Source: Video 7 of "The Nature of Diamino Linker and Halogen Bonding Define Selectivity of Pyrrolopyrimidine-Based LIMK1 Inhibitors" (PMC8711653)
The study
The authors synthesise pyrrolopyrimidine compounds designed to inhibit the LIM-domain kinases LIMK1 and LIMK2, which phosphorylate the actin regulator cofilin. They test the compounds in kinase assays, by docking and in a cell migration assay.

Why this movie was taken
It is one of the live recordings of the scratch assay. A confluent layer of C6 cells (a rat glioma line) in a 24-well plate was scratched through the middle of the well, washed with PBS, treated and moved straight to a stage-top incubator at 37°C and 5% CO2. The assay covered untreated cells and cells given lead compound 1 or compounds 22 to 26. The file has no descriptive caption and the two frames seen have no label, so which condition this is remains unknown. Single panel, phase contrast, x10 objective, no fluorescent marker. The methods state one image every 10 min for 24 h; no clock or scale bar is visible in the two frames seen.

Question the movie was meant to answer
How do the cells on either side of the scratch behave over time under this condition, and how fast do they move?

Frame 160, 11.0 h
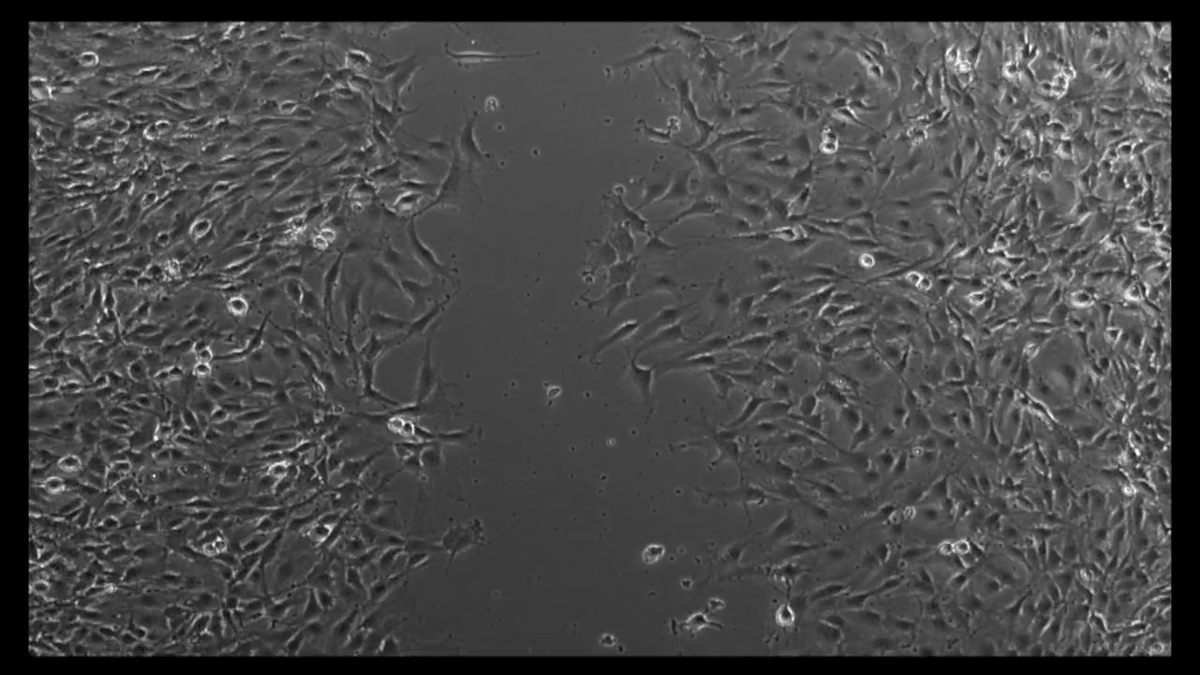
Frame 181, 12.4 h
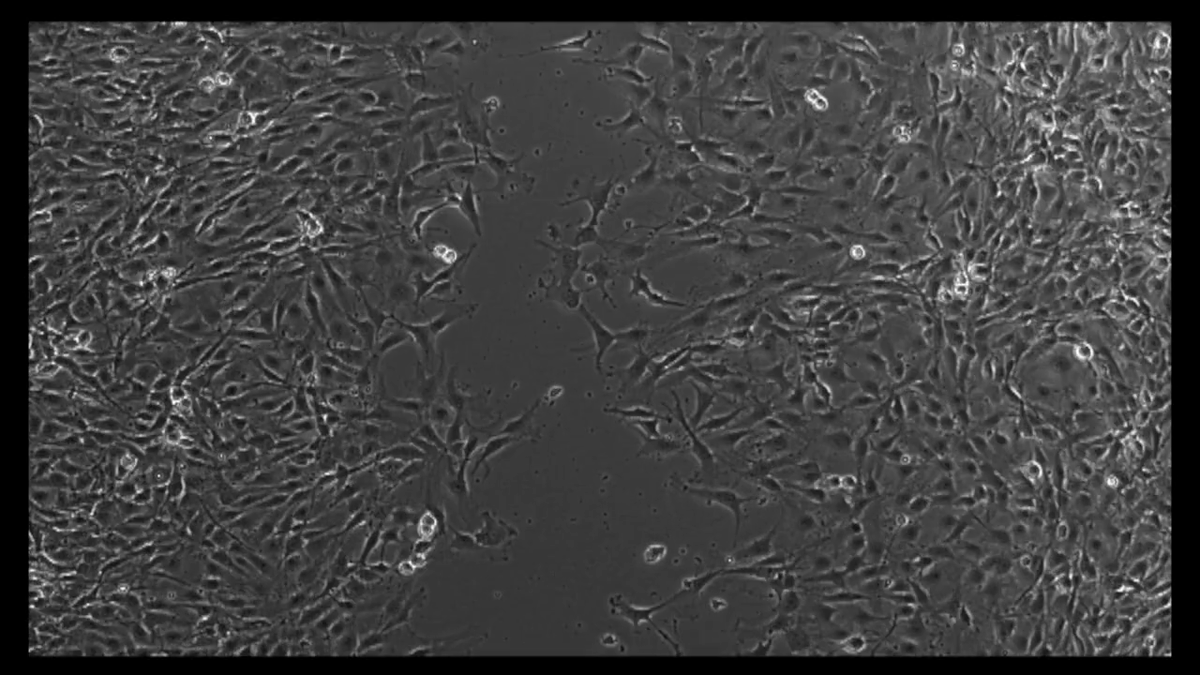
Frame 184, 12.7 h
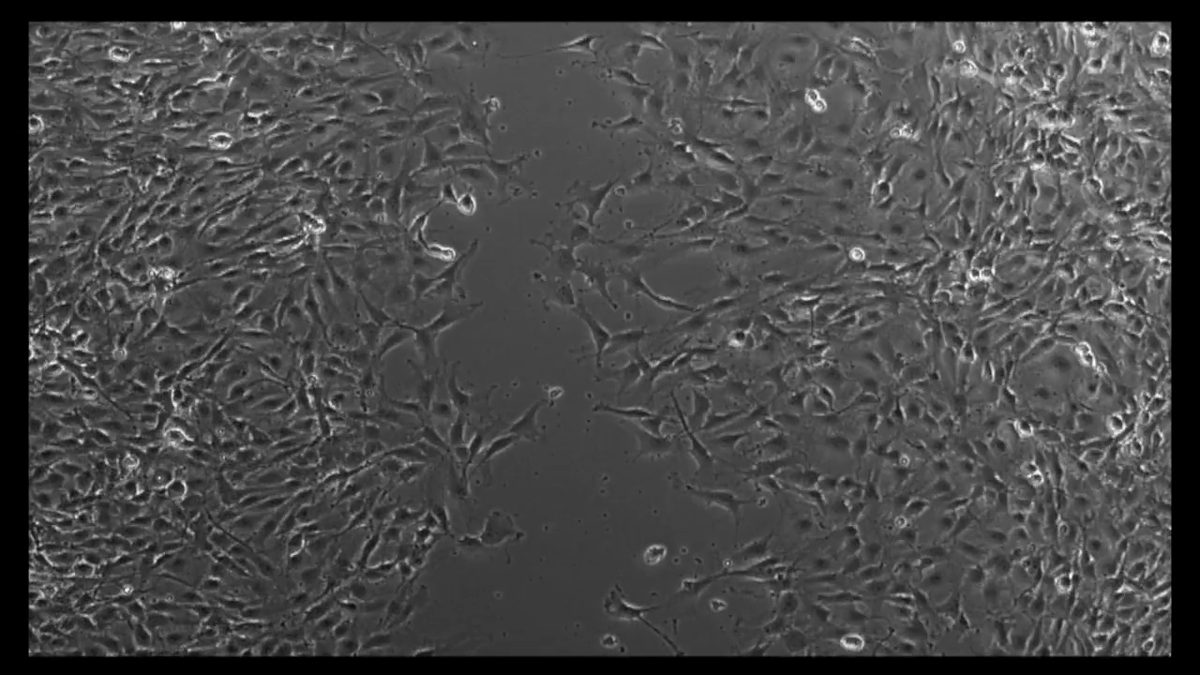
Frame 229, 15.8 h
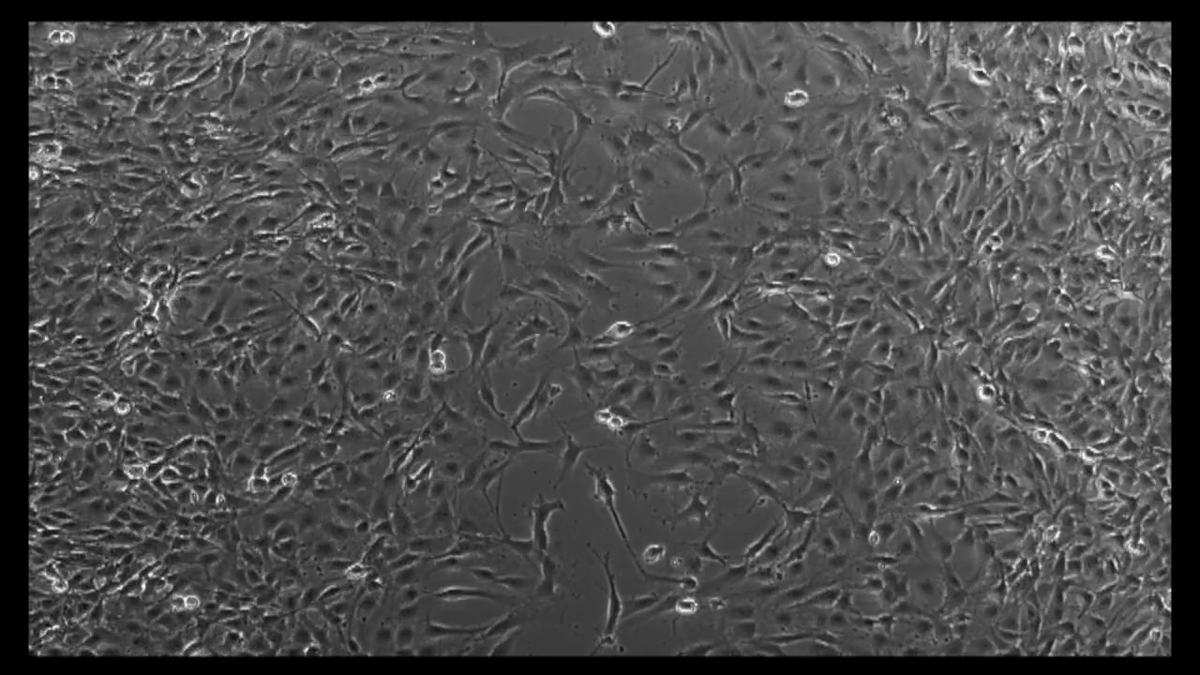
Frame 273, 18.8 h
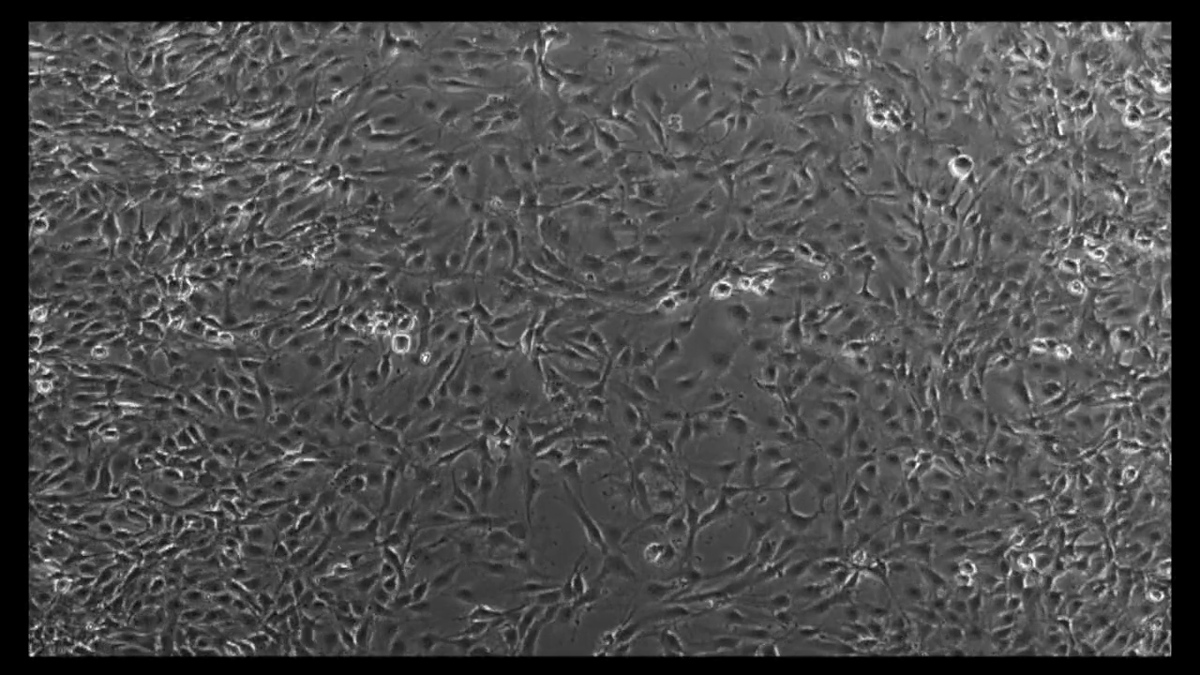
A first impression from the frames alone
A bright multicellular node lasts about 11 h, longer than the notes allowed, and later looks like a rosette. The notes treat the phase-bright clumps as lasting about three hours and loosening by 20 h. In the close-ups a granular bright group is already present at about 11.0-11.6 h, recurs in nearly the same place at 12.3-13.0 h, grows at 15.8-17.1 h and is still visible at 19.2 h. From 20.5 to 21.9 h a tight cluster of small rounded cells sits close to that site. Elongated cells converge on the node, and broad, flat, sparse cells lie on its gapward side from about 15 to 18 h. A division flattens within tens of minutes, so this is not one mitosis. Spindle-shaped cells in other monolayers can accumulate at defects in their alignment; here that is a guess. Local aggregation, a dying clone or cells piling on debris are alternatives. The 20.5 h rosette may also be a new clump nearby.

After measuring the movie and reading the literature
The 11-hour clump is several successive things
The "11-hour node" is a probably dying cell followed hours later by a slowly changing pile of cells at nearly the same spot, and whether the first helps cause the second is untested.

Cell death, depth of the pile and cause could not be tested: there is no death dye, nuclear label, height image or manipulation. What follows is sequence and association.

The first reader saw one bright node lasting 11 h that became a rosette. With repeats removed (146 pictures in 348 frames) the bright place is real, but the one node described is a succession. Two left-sheet sites about 150 px apart are easily confused. At the described one, B, a cell becomes beaded at 10.9 h and then a granular bright body, tracked from 11.1 to 14.4 h; it looks like a dying cell. From about 14.0 h spindle-shaped neighbours meet in an X and form a compact bright pile by 15.6-17.1 h. By 20-21.5 h small packed cells lie just below, the rosette; this looks continuous with the pile. Brightness rank falls to 0.59 at 14.6 h, but the window was moved at 14.2 h, so the images carry the break.

Convergence has weak support. Inflow at B reached the 97th percentile at 14-15.5 h, one of eight windows, and was 26th at 18.5-20 h. At site A, inflow was low when its star formed. An alignment defect is not supported: none sits at B before the pile assembles, with one node and one smoothing scale tested.

Lasting bright sites are ordinary: runs over 8 h occur in all 5 other movies opened, and B ranks about fifth in its own. The detector does not prove piles; by eye V3 and V5 have them and V6 is unclear.

Does debris seed piles? By eye the sequence occurs at three sites in this movie and one in V5. In counts, 28 of 207 persistent bright bodies gained a crowded bright surround, against 104 of 1,614 brief ones (stratified odds ratio 2.1-2.8). But 179 of 207 did not, B itself missed the cutoff (0.85), single-movie rank tests are mostly not significant, the bodies are not all corpses, and the test followed the sighting. Crowded places may simply hold bright bodies longer. I put a causal role at 0.2.

The paper reports speed only; Figure 3 stops at 12 h, and Table1.DOCX does not mention the assay. Astrocytes gathering corpses after a scratch is the nearest known result (PMC3312890). What could be new is only that motile glioma cells pile up and outlast the debris, at a few sites.

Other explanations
1. One multicellular node for 11 h. For: phases 2 and 3 look continuous, and the place stays bright. Against: only a granular body before about 14 h. 0.1.
2. General crowding, place coincidental. For: lasting bright sites in every movie, brightness rises through the movie, B near the old margin, 179 of 207 bodies without a following bright surround. Against: the similar-looking sites and modest stratified excess. About 0.6 as the cause of piling; compatible with the succession.
3. Alignment defect gathers cells. For: reviewed for other cells in PMC10372565; a +1/2, -1/2 pair 30-40 px away at 15.5-17 h and a -1/2 at (172,300) from 20 h. Against: no defect within about 30 px of (168,300) in 9-14 h and 14-15.5 h maps except none closer than (124,300) at 12.5-14 h; the map finds defects elsewhere. PMC12247727 reports lower density at both defect kinds. Only one node and one smoothing scale tested. 0.1.
4. All mitoses or a failed division. For: mitoses add brightness near 16.9 and 20 h. Against: 3 h granular body, pile over 4 h. 0.05 for all mitoses; a failed division before the granular phase is not excluded.
5. Focus, display or repeats. Against: checks. <0.02.
6. Dying clone: untestable without lineage marks.

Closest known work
Nearest: PMC3312890 (opened): after a scratch, astrocytes gather and engulf dead cells; groups of corpses are garnered by astrocytes. Same: glial culture, scratch, corpses collected. Differs: astrocytes that do not migrate, engulfment shown. What would be left as new is only a pile of motile glioma cells outlasting the debris, seen at a few sites, cause untested.
PMC12247727 (opened): glioma cultures, apoptosis up about 30% at -1/2 defects, density lower at both kinds. Differs: averages over defects, no clump after death in the passages read.
PMC11095212 (opened): glioma cells without laminin cluster densely. Same: clustering in 2D glioma culture. Differs: no corpse or single-site history in the passages read.
PMC10372565 (opened): reviews accumulation at positive defects; its own fibroblasts do it without collective inflow.
PMC6695441 (opened): phagocytosis by non-professional cells is general; no glioma passage found.
PMC7593581 (not opened, search opening only): neural progenitor rosettes around a lumen.

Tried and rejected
Strict blob detector: 5 long tracks, missed A and B, so uninformative. Relaxed detector recovered A, B and (917,136); its comparison with random sites (p 2e-6 for post rank, but p 0.064 for the top-decile cutoff) was set aside because random sites are not matched for holding a bright body and V5 supplied 118 tracks. Short-lived bodies were used instead. Measurements against the reading: rosette-site inflow 6th percentile at 18.5-20 h and about 41st-56th in most other bins; A inflow 24th-42nd percentile while its star formed (98th only at 15.5-17 h); second A position 4th percentile from 20 h. Bodies without a pile, e.g. (890,272) at 6.3-17.6 h; piles without a visible body, e.g. (790,290) and V3 (310,390). Whole-field brightness maps are dominated by bright field edges.

